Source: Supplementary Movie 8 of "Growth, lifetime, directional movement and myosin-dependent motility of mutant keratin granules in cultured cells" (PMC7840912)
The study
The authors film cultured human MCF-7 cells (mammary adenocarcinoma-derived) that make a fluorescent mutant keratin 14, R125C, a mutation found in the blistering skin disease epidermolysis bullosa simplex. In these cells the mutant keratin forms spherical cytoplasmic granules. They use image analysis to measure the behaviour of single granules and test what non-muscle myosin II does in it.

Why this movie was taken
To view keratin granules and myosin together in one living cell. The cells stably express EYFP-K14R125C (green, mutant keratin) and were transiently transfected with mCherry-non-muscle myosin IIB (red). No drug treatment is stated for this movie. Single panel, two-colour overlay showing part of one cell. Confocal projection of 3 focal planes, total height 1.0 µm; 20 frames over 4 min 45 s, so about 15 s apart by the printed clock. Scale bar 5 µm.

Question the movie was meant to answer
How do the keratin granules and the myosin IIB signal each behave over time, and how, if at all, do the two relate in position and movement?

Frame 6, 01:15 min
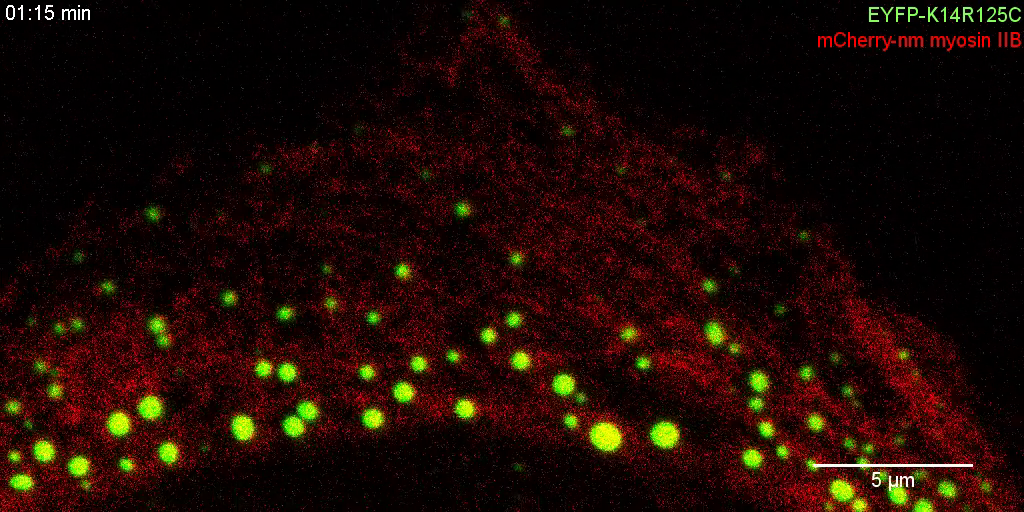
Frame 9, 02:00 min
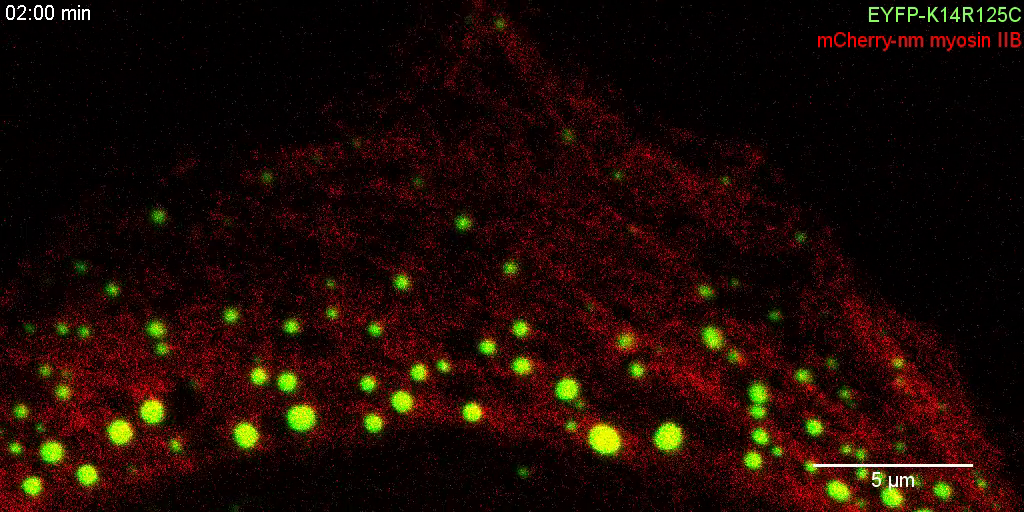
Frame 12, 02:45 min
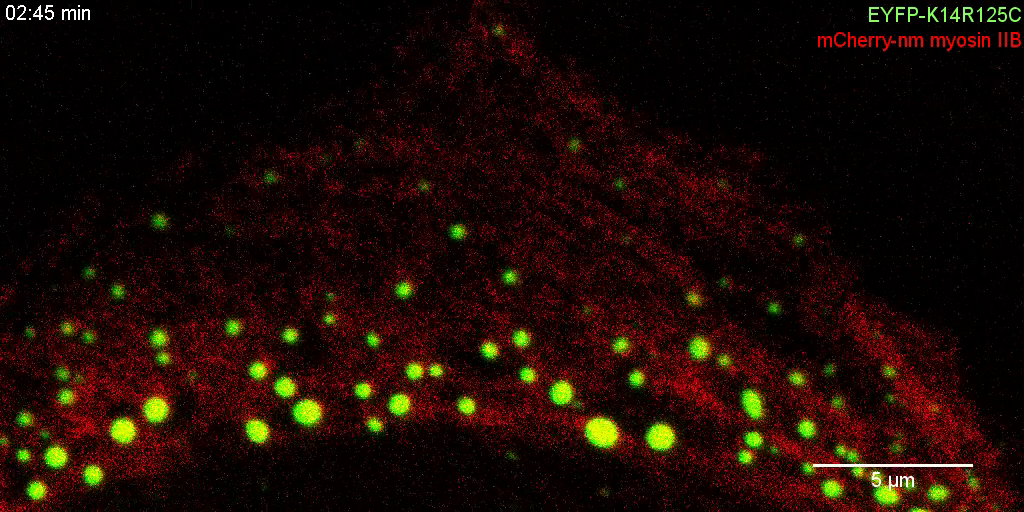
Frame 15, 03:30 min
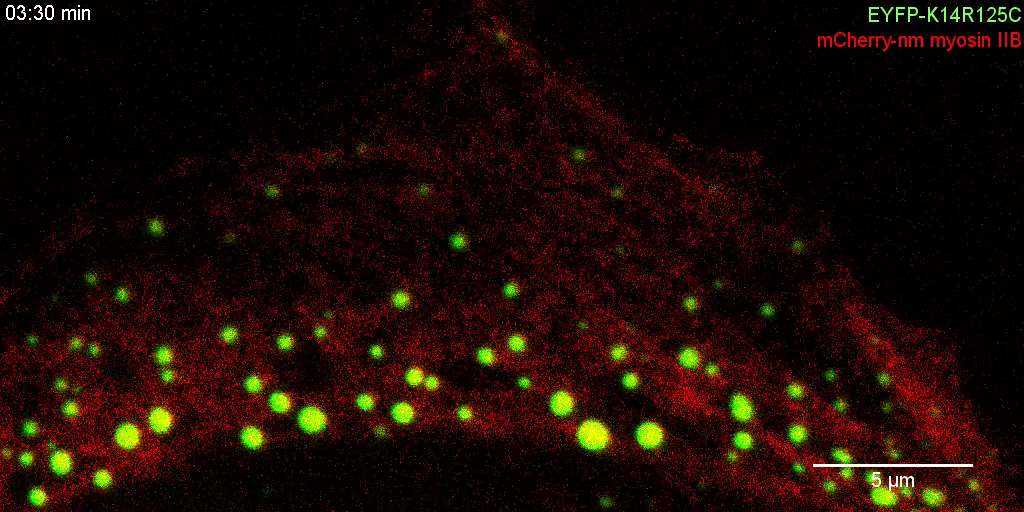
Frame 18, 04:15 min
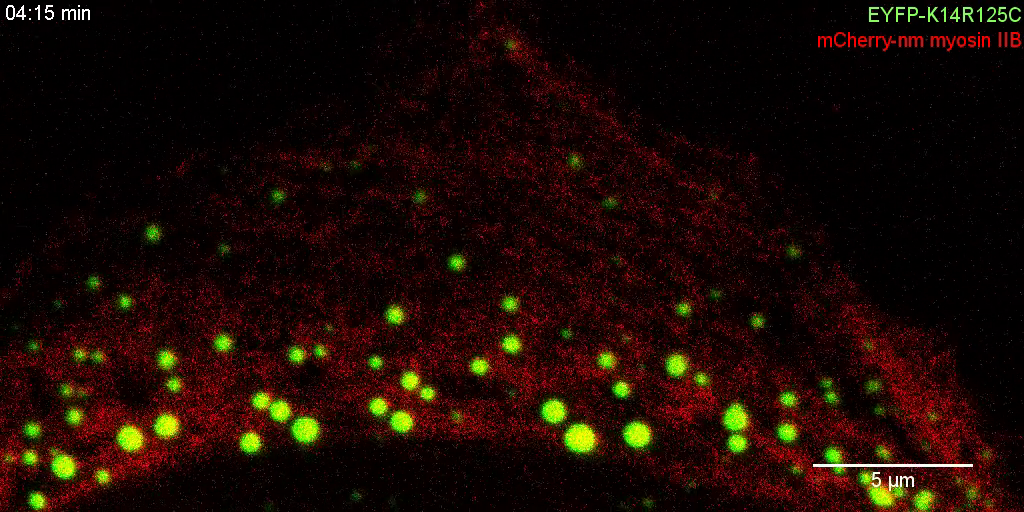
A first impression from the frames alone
Granules seem to switch from stable to rapid dissolution, each on its own schedule. Frames: the medium granule keeps roughly its width until about 02:00, then shrinks steadily and is gone by about 04:15. The innermost chain granule shrinks from about 02:45 and is almost gone by 04:00. Similar granules within a micrometre or two stay stable. Shrinkage in width over several frames, rather than uniform dimming, suits loss from the surface. Inference: a local or granule-specific trigger, such as phosphorylation, chaperone binding or entry into low-keratin cytoplasm, may start dissolution. This goes beyond the zone-level growth and loss pattern because neighbours in the same zone differ.

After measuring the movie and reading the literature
Keratin granules grow slowly, then dissolve quickly
Clumps of mutant keratin that drift inward stop growing and vanish over a few minutes at somewhat different times, which is the growth-then-rapid-loss life cycle this paper already measured; a separate trigger for each clump is not shown.

What is missing comes first: no movie opened has separate z-planes or a reporter for phosphorylation or chaperones, so volume per granule and the proposed trigger are untested.

Mutant keratin granules form near the cell edge, ride inward and enlarge. The reader saw two shrink beside stable neighbours and proposed a switch to rapid dissolution on individual schedules.

The loss is real. Eleven of 92 longer tracks lost most of their signal while others grew in the same frames, so bleaching is excluded. Of the two named examples, one behaved as described: the medium granule held 73-83 units until about 02:00, then fell to 2.6 by 04:15. The chain granule declined from the first frames and was near 30% at 02:45, its stated onset; saturated display hid the early loss. A break fits best in 5 of 11 and a smooth bend in 5 of 11, including the medium granule. A sharp switch is not shown.

Focus loss is the main rival. At equal signal, shrinking granules are narrower and brighter than growing ones, opposite to defocus, and similar loss occurs in deeper stacks: 453 complete events in Movie 1, median 143 s, and 127 candidates in Movie 7. It remains possible for single granules such as track 4.

Place is the main determinant. Shrinking windows fall from 86% at the inner myosin edge to 2% beyond 3 µm; in Movie 1 from 44.5% to 0.2-0.4%. The reader's point that neighbours differ is weaker than it looks. Of 23 neighbour observations 18 kept their signal, but mostly because they lay farther out; of 7 at the same or greater depth, 4 kept it and 3 were dissolving too. One clear case remains: a granule lost 69% while one 0.65 µm deeper gained 15%. In Movie 1, 86% of 140 same-depth neighbours were not dissolving at an onset, near chance expectation. Dissolution is not a synchronous front, but arrival, height and age could explain that.

The source paper already reports the core: growth, plateau, then rapid near-linear disassembly at an inner transition zone (Fig 4C-E, Movie 5, Fig 3C). A model paper also has mutant particles disassembling as they move inward. I found no explicit neighbour comparison.

Conclusion: partly right. One of two examples has a display-made onset, the core is known, and the asynchrony that is left is most likely ordinary scatter.

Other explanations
1. Focus loss from the 1.0 µm stack. About 12% for the bulk, higher for single granules (track 4 ends broad and dim). FOR: thin stack, cell thickens inward. AGAINST: at equal fitted signal shrinking granules are narrower and brighter than growing ones (at 20-30 units sigma 3.81 vs 4.40 px, amplitude 251 vs 207); similar loss occurs in Movie 7 (6 planes, 3.44 µm) and Movie 1 (5 planes). The decisive test, volume in separate z-planes, cannot be run on projections, so it is not excluded per granule.
2. Display clipping gives a false stable-then-sudden course. Shown for track 9; does not explain track 18 after fitting.
3. Constant loss from the surface. Cannot tell. Main-movie power-law exponents 0.2-1.35 (including partly faded track 3) are below the expected 3, but clipping and hidden black level bias them; in Movie 1 durations for thirds of peak signal (122, 139, 168 s) rise about as constant radial loss would predict.
4. Granule-specific biochemical trigger as a needed extra cause. About 10%; untested, and asynchrony itself is what chance within the zone would give.
5. Transfer of keratin from dissolving to neighbouring granules. About 3%. Fewer co-dissolving close pairs than depth predicts (25 vs 39.2 at 1-1.5 µm; 134 vs 133.6 at 3-5 µm), but segmentation borders and repeated sampling of tracks can produce this.
6. Merging or bleaching: excluded for the reader's two examples, which fade as separate spots while neighbours grow.

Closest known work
PMC7840912 (source; opened) is the nearest: same cells, same growth-plateau-fast-loss course, same inner zone, 137 granules aligned to maximum. Left as new: only an explicit neighbour comparison.
PMC7177522 (computational model of K14 R125P keratin dynamics; opened): mutant particles disassemble into the soluble phase as they move toward the nucleus, with bulk rates; no single-granule onset or neighbour comparison in the passages read.
PMC4379186 (keratin turnover and transport models; search opening only): bulk turnover, not granules.
PMC8542385 (kinase-inhibitor screen on mutant K14 aggregates; search opening only): aggregate load, not single-granule onset.
Werner et al. 2004 Mol Biol Cell is cited in PMC7177522; not found in the search and not opened.

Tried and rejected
Neighbour anti-synchrony as evidence of exchange: both-dissolving pairs 0.0070 vs shuffled 0.0101 (95% 0.0073-0.0133), rejected as not track-clustered and open to segmentation cross-talk. Small size as trigger: at fixed depth smaller granules are more often dissolving (AUC for larger 0.30-0.40), rejected as circular because dissolving granules are already smaller. Loss-law exponent as mechanism: rejected because of saturation and clipped black level. Global phase correlation for drift was unreliable over long lags. One Movie 1 fitting run returned no output and was rerun. Two keratin literature searches gave nothing on point. Not run: shared onset-position test in the main movie (too few onsets inside it), z-resolved volume, kinase or chaperone reporters.

